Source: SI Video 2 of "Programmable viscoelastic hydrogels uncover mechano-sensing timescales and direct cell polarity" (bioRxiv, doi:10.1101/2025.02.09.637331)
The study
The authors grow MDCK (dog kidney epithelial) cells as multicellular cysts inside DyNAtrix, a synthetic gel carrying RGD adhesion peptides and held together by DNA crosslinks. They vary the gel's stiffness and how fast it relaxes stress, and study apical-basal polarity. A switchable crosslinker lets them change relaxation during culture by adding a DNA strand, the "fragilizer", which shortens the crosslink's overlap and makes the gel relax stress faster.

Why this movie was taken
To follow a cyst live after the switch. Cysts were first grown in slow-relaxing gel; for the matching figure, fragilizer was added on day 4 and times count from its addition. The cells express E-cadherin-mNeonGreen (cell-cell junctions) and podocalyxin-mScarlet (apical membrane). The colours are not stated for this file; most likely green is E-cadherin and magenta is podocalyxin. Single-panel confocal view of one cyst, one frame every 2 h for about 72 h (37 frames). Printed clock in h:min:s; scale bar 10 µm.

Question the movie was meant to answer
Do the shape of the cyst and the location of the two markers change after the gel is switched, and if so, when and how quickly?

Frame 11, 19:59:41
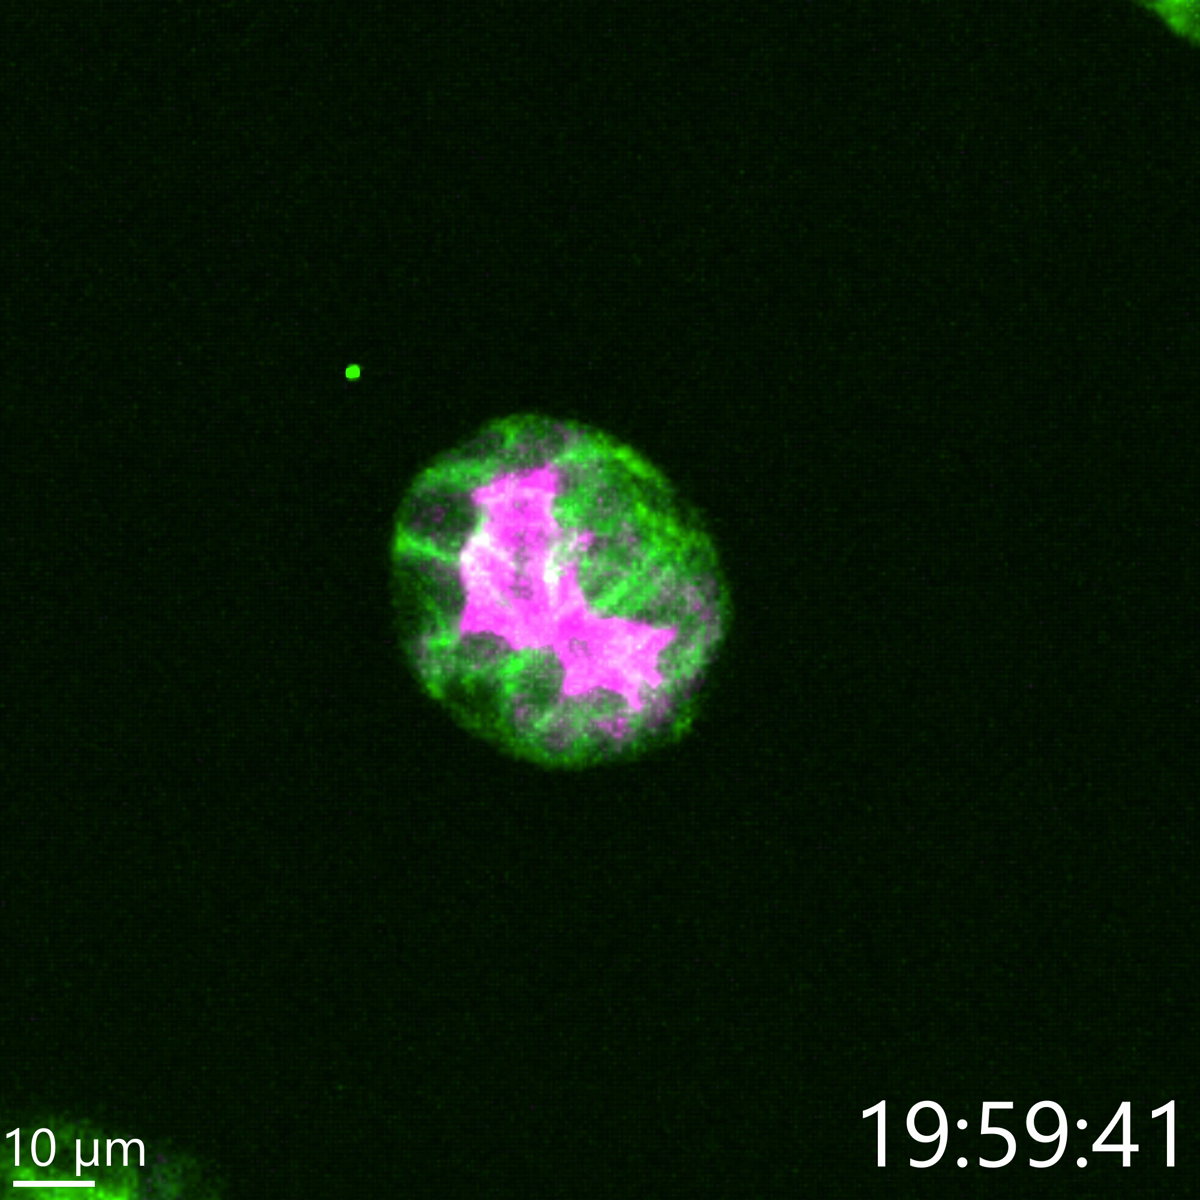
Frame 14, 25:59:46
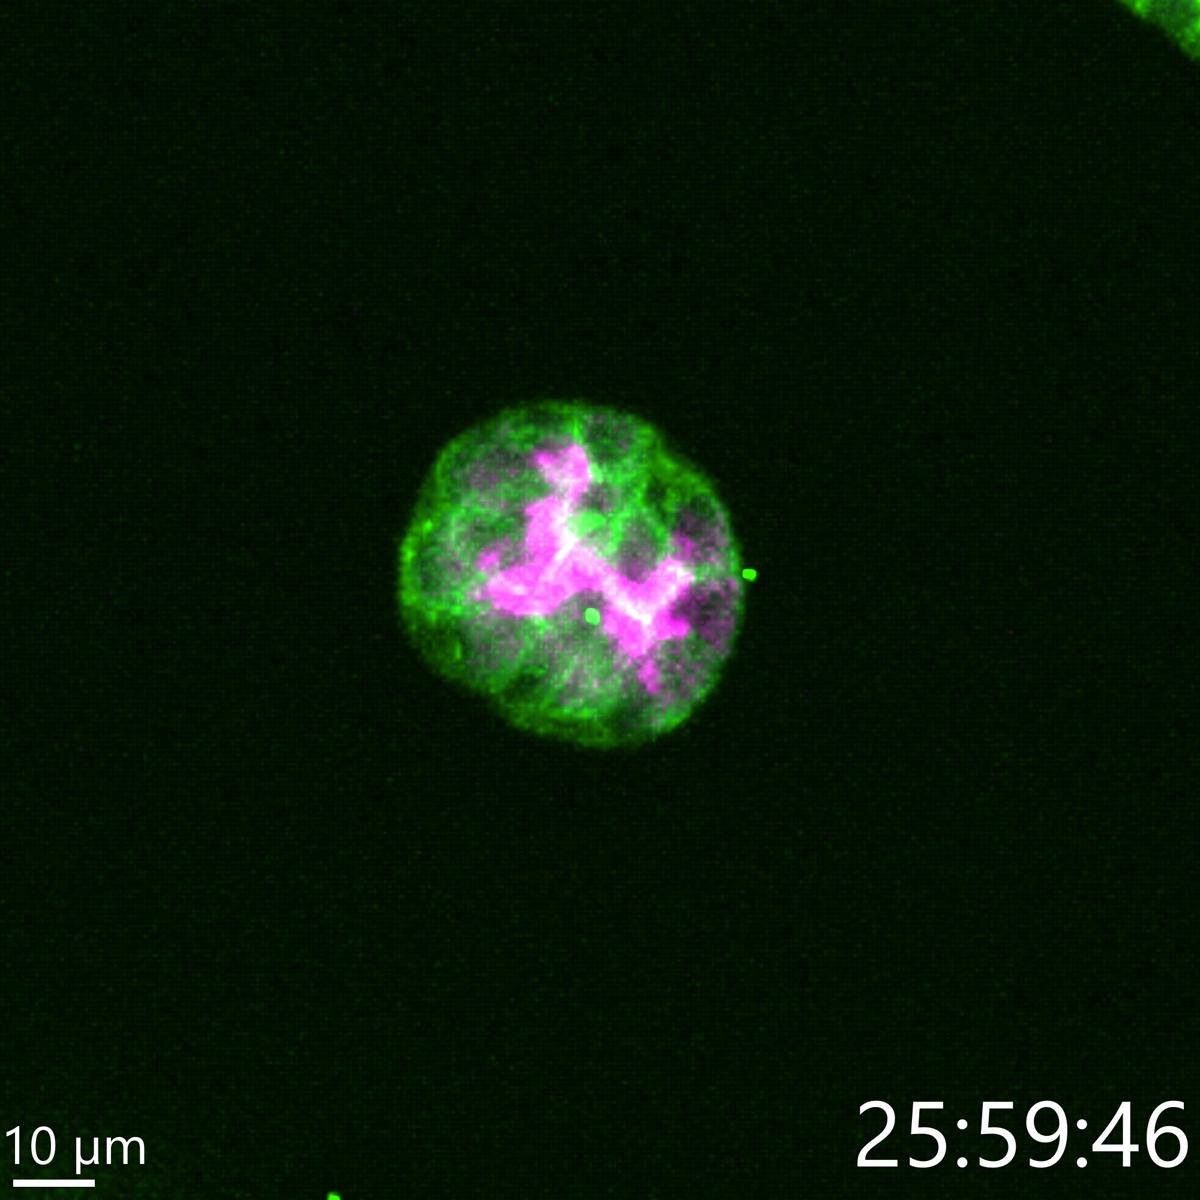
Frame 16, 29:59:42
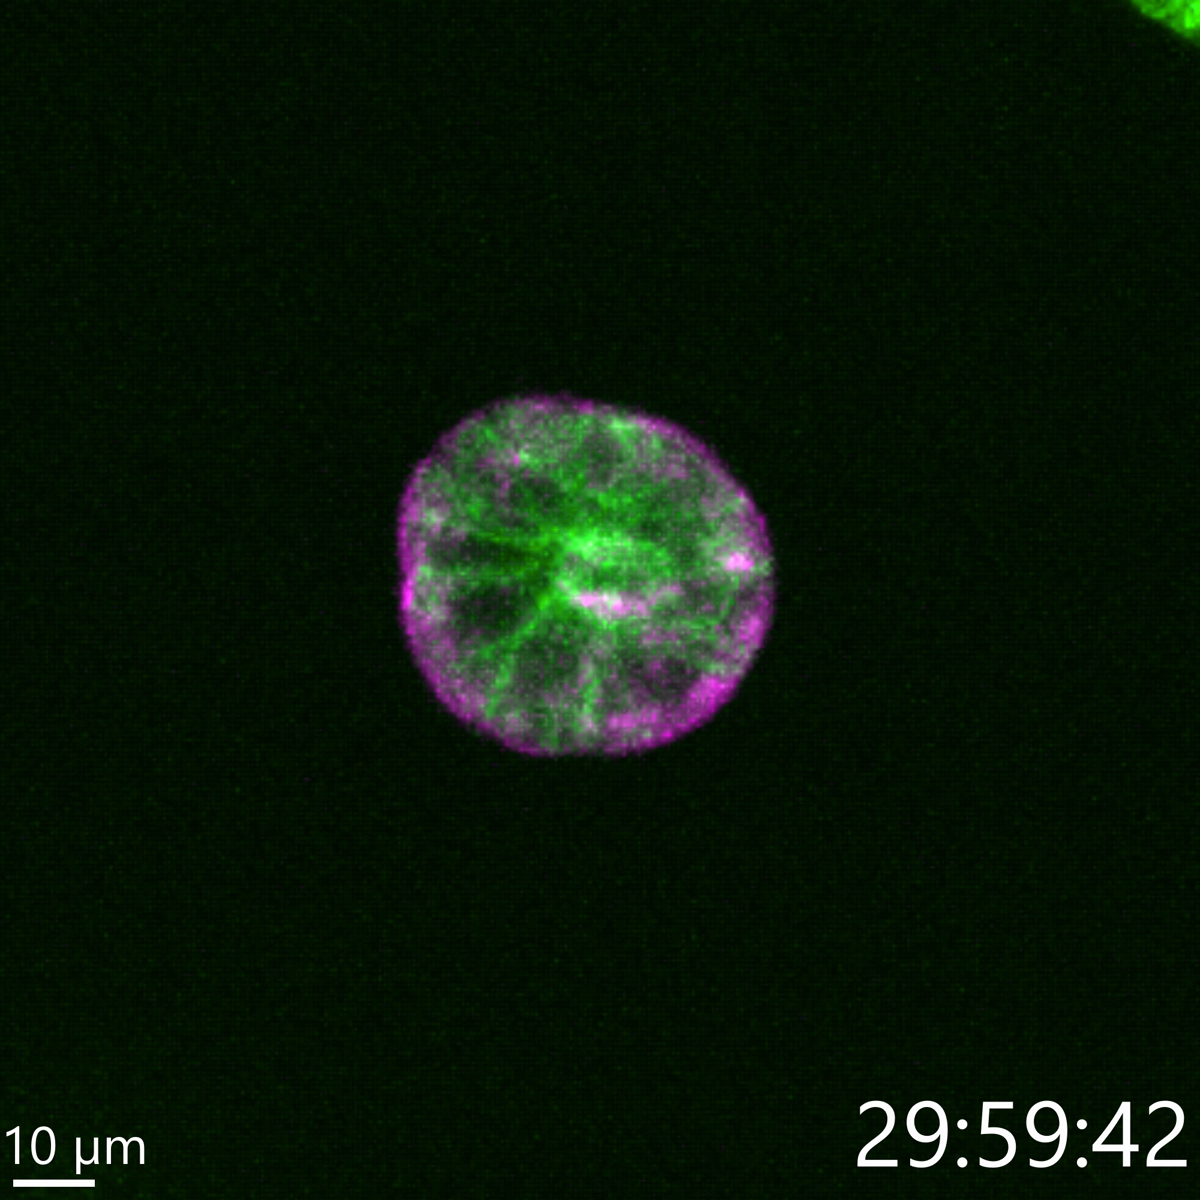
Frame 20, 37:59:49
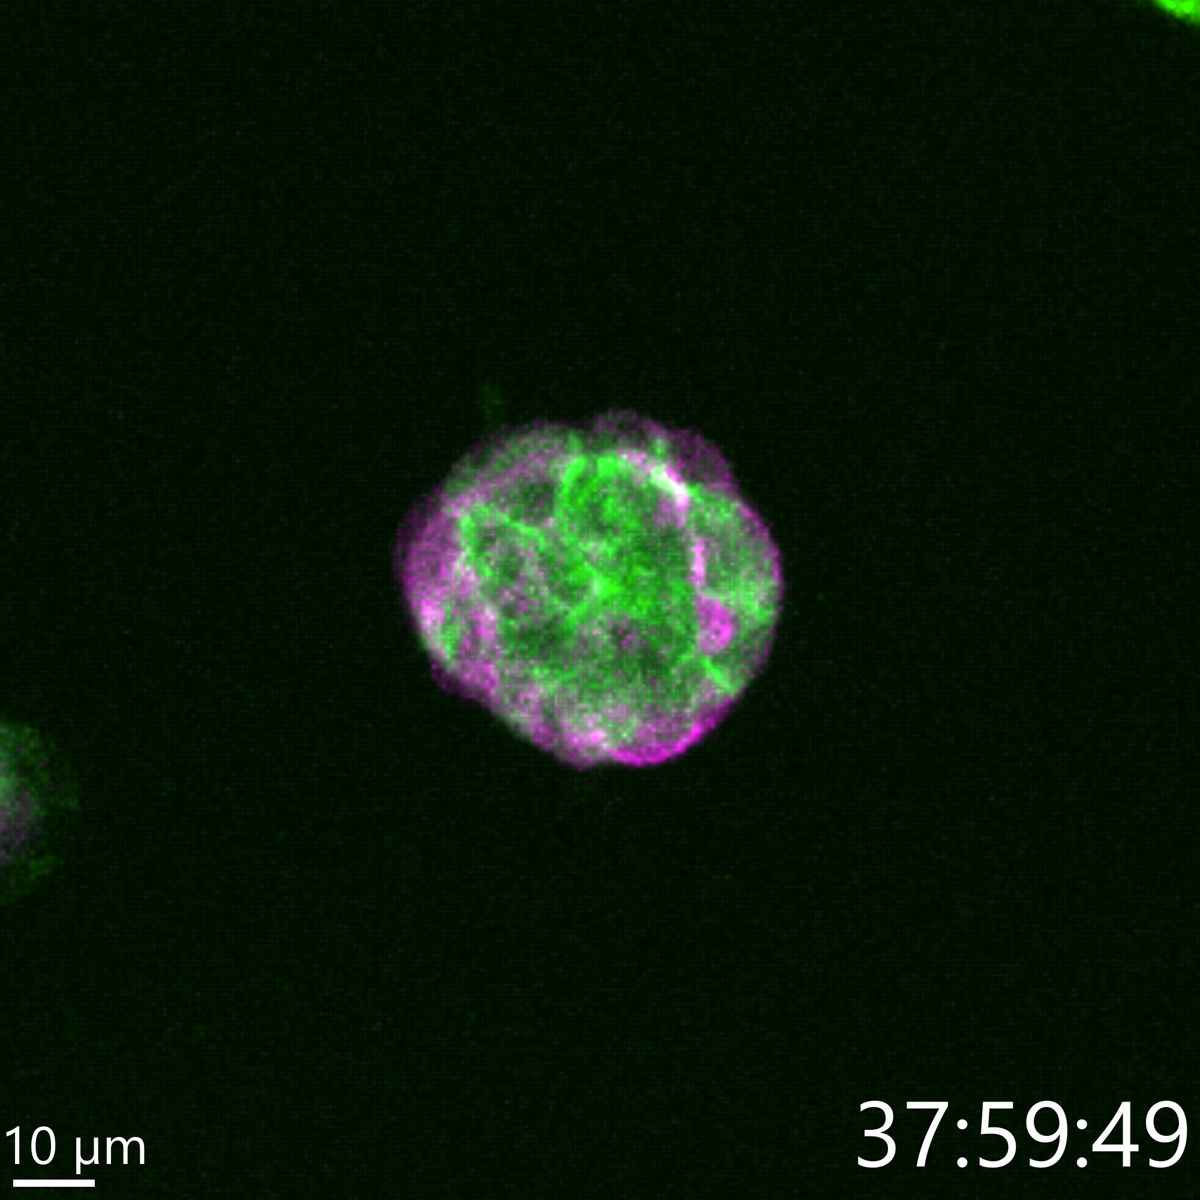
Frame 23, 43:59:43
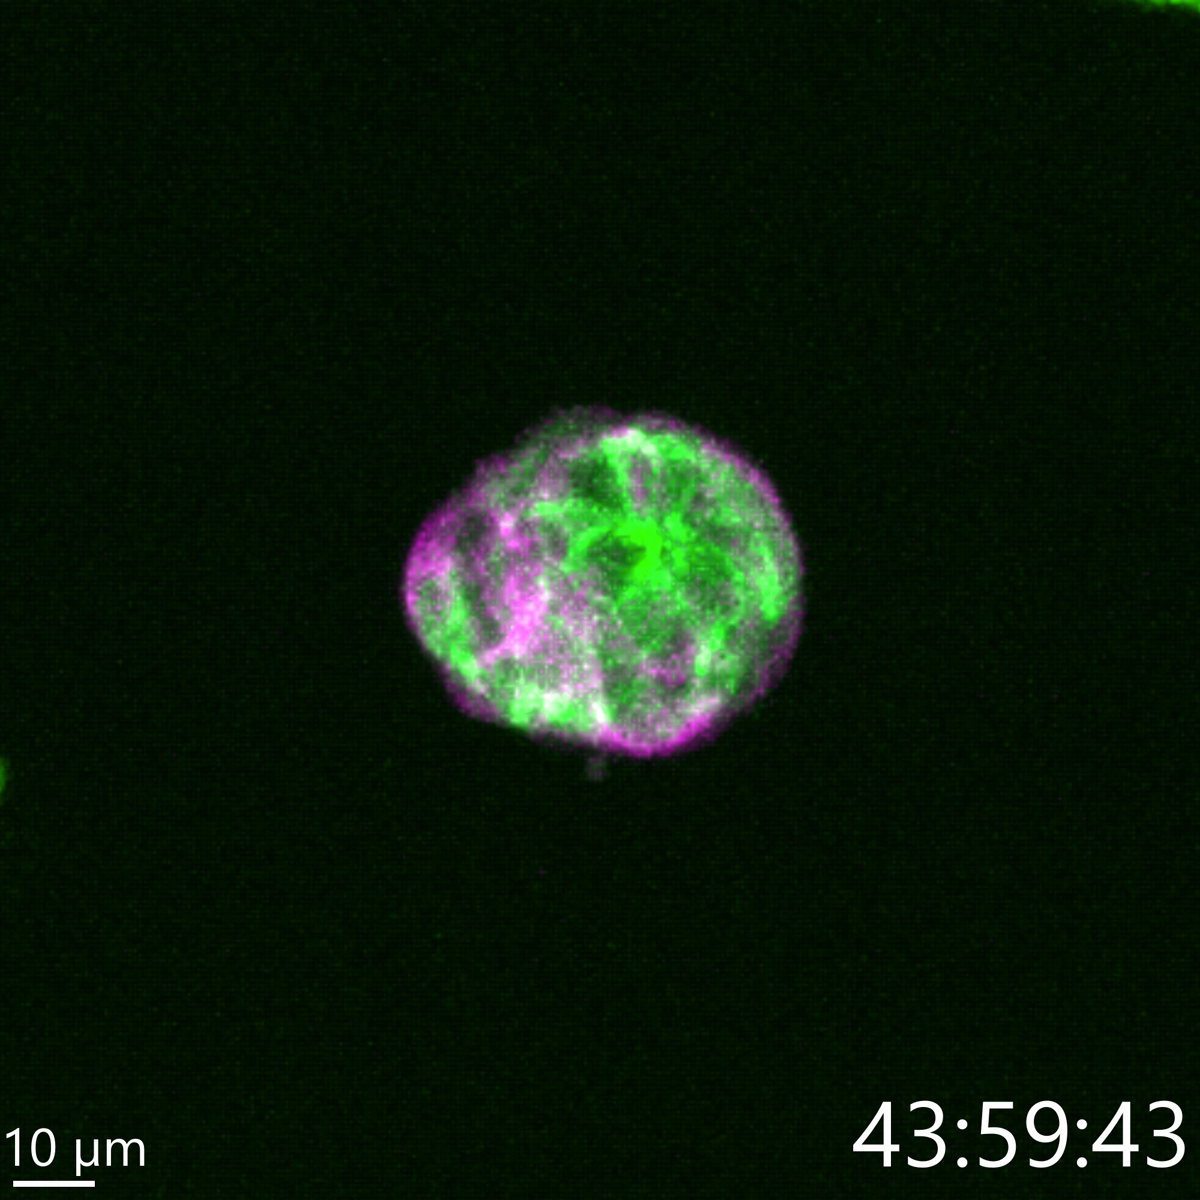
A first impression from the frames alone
Outer apical surface appears on many cells at once, including the side far from the one internal arm that touches the rim. Seen: at 26 h the rim is E-cadherin-edged with no podocalyxin layer. At 28 h a thin podocalyxin layer lies outside E-cadherin along much of the rim, clearly on the flank opposite the arm that reaches the margin, while two bright internal domains remain. By 30 h the rim is nearly complete. Established: podocalyxin is a membrane protein and neighbouring cells do not share a membrane, so it cannot spread from cell to cell out of a pore. Inference: a single opening would have to turn the whole cell layer inside out, whereas a nearly synchronous gain with internal domains still present fits each cell adding podocalyxin to its own outer membrane, perhaps under a cyst-wide trigger such as a mechanical, junctional or ionic signal. How so many cells would switch within 2 h after a 26 h lag is unexplained.

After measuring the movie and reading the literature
Kidney cysts probably flip inside out through openings
In two of two kidney-cell cysts followed after their gel was made to relax faster, the inner-surface marker came to cover most of the outside within one 2-hour frame; in one of the two it first showed at a single patch, where a stalk then joined the inner cavity to the outside, which suggests, without proving, that the cyst turns inside out.

What cannot be tested comes first: with one view every 2 h, neither movie can show whether cells gain outer podocalyxin together or in a fast wave, and no unswitched movie exists.

The observation is real. Until 26 h the main cyst's gel-facing surface carries E-cadherin and almost no podocalyxin. At 28 h podocalyxin lies outside E-cadherin almost all the way round while bright internal domains remain; by 30 h the rim is complete. Positive sectors go from 1 to 23 of 24 in one frame, and rim E-cadherin halves. The change lasts to 72 h without a background step. The same one-frame switch occurs in Video 1 at 44-46 h, so in 2 of 2 cysts.

The inference that each cell switches by itself is not supported, though not excluded for the main cyst. A half-everted shell cut across its axis looks like an outer turned ring around an inner unturned one, so an opening outside the plane could light the whole rim (inference). In Video 1, 1 of 2 cysts, the start is local: at 44 h podocalyxin passes outside E-cadherin at six contiguous 5-degree steps where none of 22 earlier frames shows it. Two hours later 40 of 49 angles are positive, and a podocalyxin-lined stalk joins an internal cavity to the rim about 1.5 µm from that patch. That cyst also makes its largest shrinkage (-14.1%) and largest expansion (+27.2%) of 36 steps around the flip.

Two measurements went against a shared signature. The main cyst has no early patch and no unusual shrinkage, and its transient tangential E-cadherin pattern does not repeat in Video 1. I put eversion at about 65%, a mixture with trafficking at 16% and cell-by-cell trafficking at 15%.

The paper reports the day-long lag, no gradual basal podocalyxin and a switch in under 2 h, and prints the 28 h state in Fig 4g; in what I read it describes no local start, stalk or mechanism. Figs S12 and S13 show only fixed-day outcomes. The nearest paper opened, PMC13405224, already describes collective MDCK eversion inside matrix after Rho activation or laser cutting; PMC6391775 shows it in enteroids. What may be new is faster gel relaxation as the trigger in an RGD gel, but cause is untested in these two movies. Imaging whole cysts in 3D every few minutes from 20 h would decide: eversion predicts one or few starting sites and cells turning outward with their neighbours.

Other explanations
1. Each cell moves podocalyxin to its own basal membrane under a cyst-wide trigger (first reader): about 15%. For: the main cyst shows no local precursor, 23/24 sectors at once; Co et al. 2019 cites Wang 1990 for reversal by protein and organelle migration in MDCK spheroids. Against: local start and stalk in 1 of 2 cysts. Not excluded for the main cyst.
2. Mixed: local opening and partial turning, with trafficking finishing the rim: about 16%. Fits both movies; not separable at 2 h.
3. Shed lumenal material coating the outside: about 3%. The early Video 1 patch alone could be this; the lasting rim argues against it as the whole account.
4. Plane change, rotation or display artefact making the rim signal: about 1%. Lasting, large, 2 of 2 cysts. Plane or rotation could still alter which internal domains show in frame 15.

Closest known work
Nearest opened: PMC13405224. MDCK and Caco-2 spheroids turn apical-out inside Matrigel by collective eversion after Rho activation; laser ablation triggers it in 4 of 5 wild-type cysts; proposed as broken cell-cell adhesions, then collective migration needing alpha6beta4-laminin. Same: MDCK, in matrix, apical-out. Differs: drug or laser trigger and laminin matrix, with none found in collagen. Left as new: a possible gel-relaxation trigger in an RGD synthetic gel, with a local start and stalk in one cyst.
PMC6391775 (Co 2019, opened): enteroids evert as a unit after matrix removal, expelling lumen contents; contrasts this with protein migration in MDCK spheroids (Wang 1990, not read). Differs: intestinal, matrix removed.
PMC10541472 (Narayanan 2023, 'Rho activation drives luminal collapse and eversion in epithelial acini'): known by citation only; not in the open collection.
PMC11609601 (abstract only): two-cell-stage apical endocytosis, opposite direction. PMC12927536 (abstract only): synthetic dynamic gel guiding intestinal organoid polarity.

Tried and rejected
Tangential E-cadherin alignment as a sign of turning: peaks in main frame 15, fails to repeat in Video 1 with a clean mask, and late main frames reach 0.63; dropped. Shrinkage before the flip as a shared sign: extreme in Video 1 (-14.1%), ordinary in the main cyst (-3.8%); kept for Video 1 only. Rim precursor in main frames 10-14: none. Threshold dependence of the Video 1 patch: survives four thresholds, narrowing to two steps at the strictest. Whole-field channel misregistration: unlikely, as the offset is confined to 280-305 deg in frame 23. Focus jump at Video 1 frame 23: the neighbour shows no step in brightness or sharpness, though it is dim and out of focus, so weak. A check merged the neighbouring cyst in several frames; its areas were discarded. In-plane total red not used for conservation, because lumens saturate before the flip.

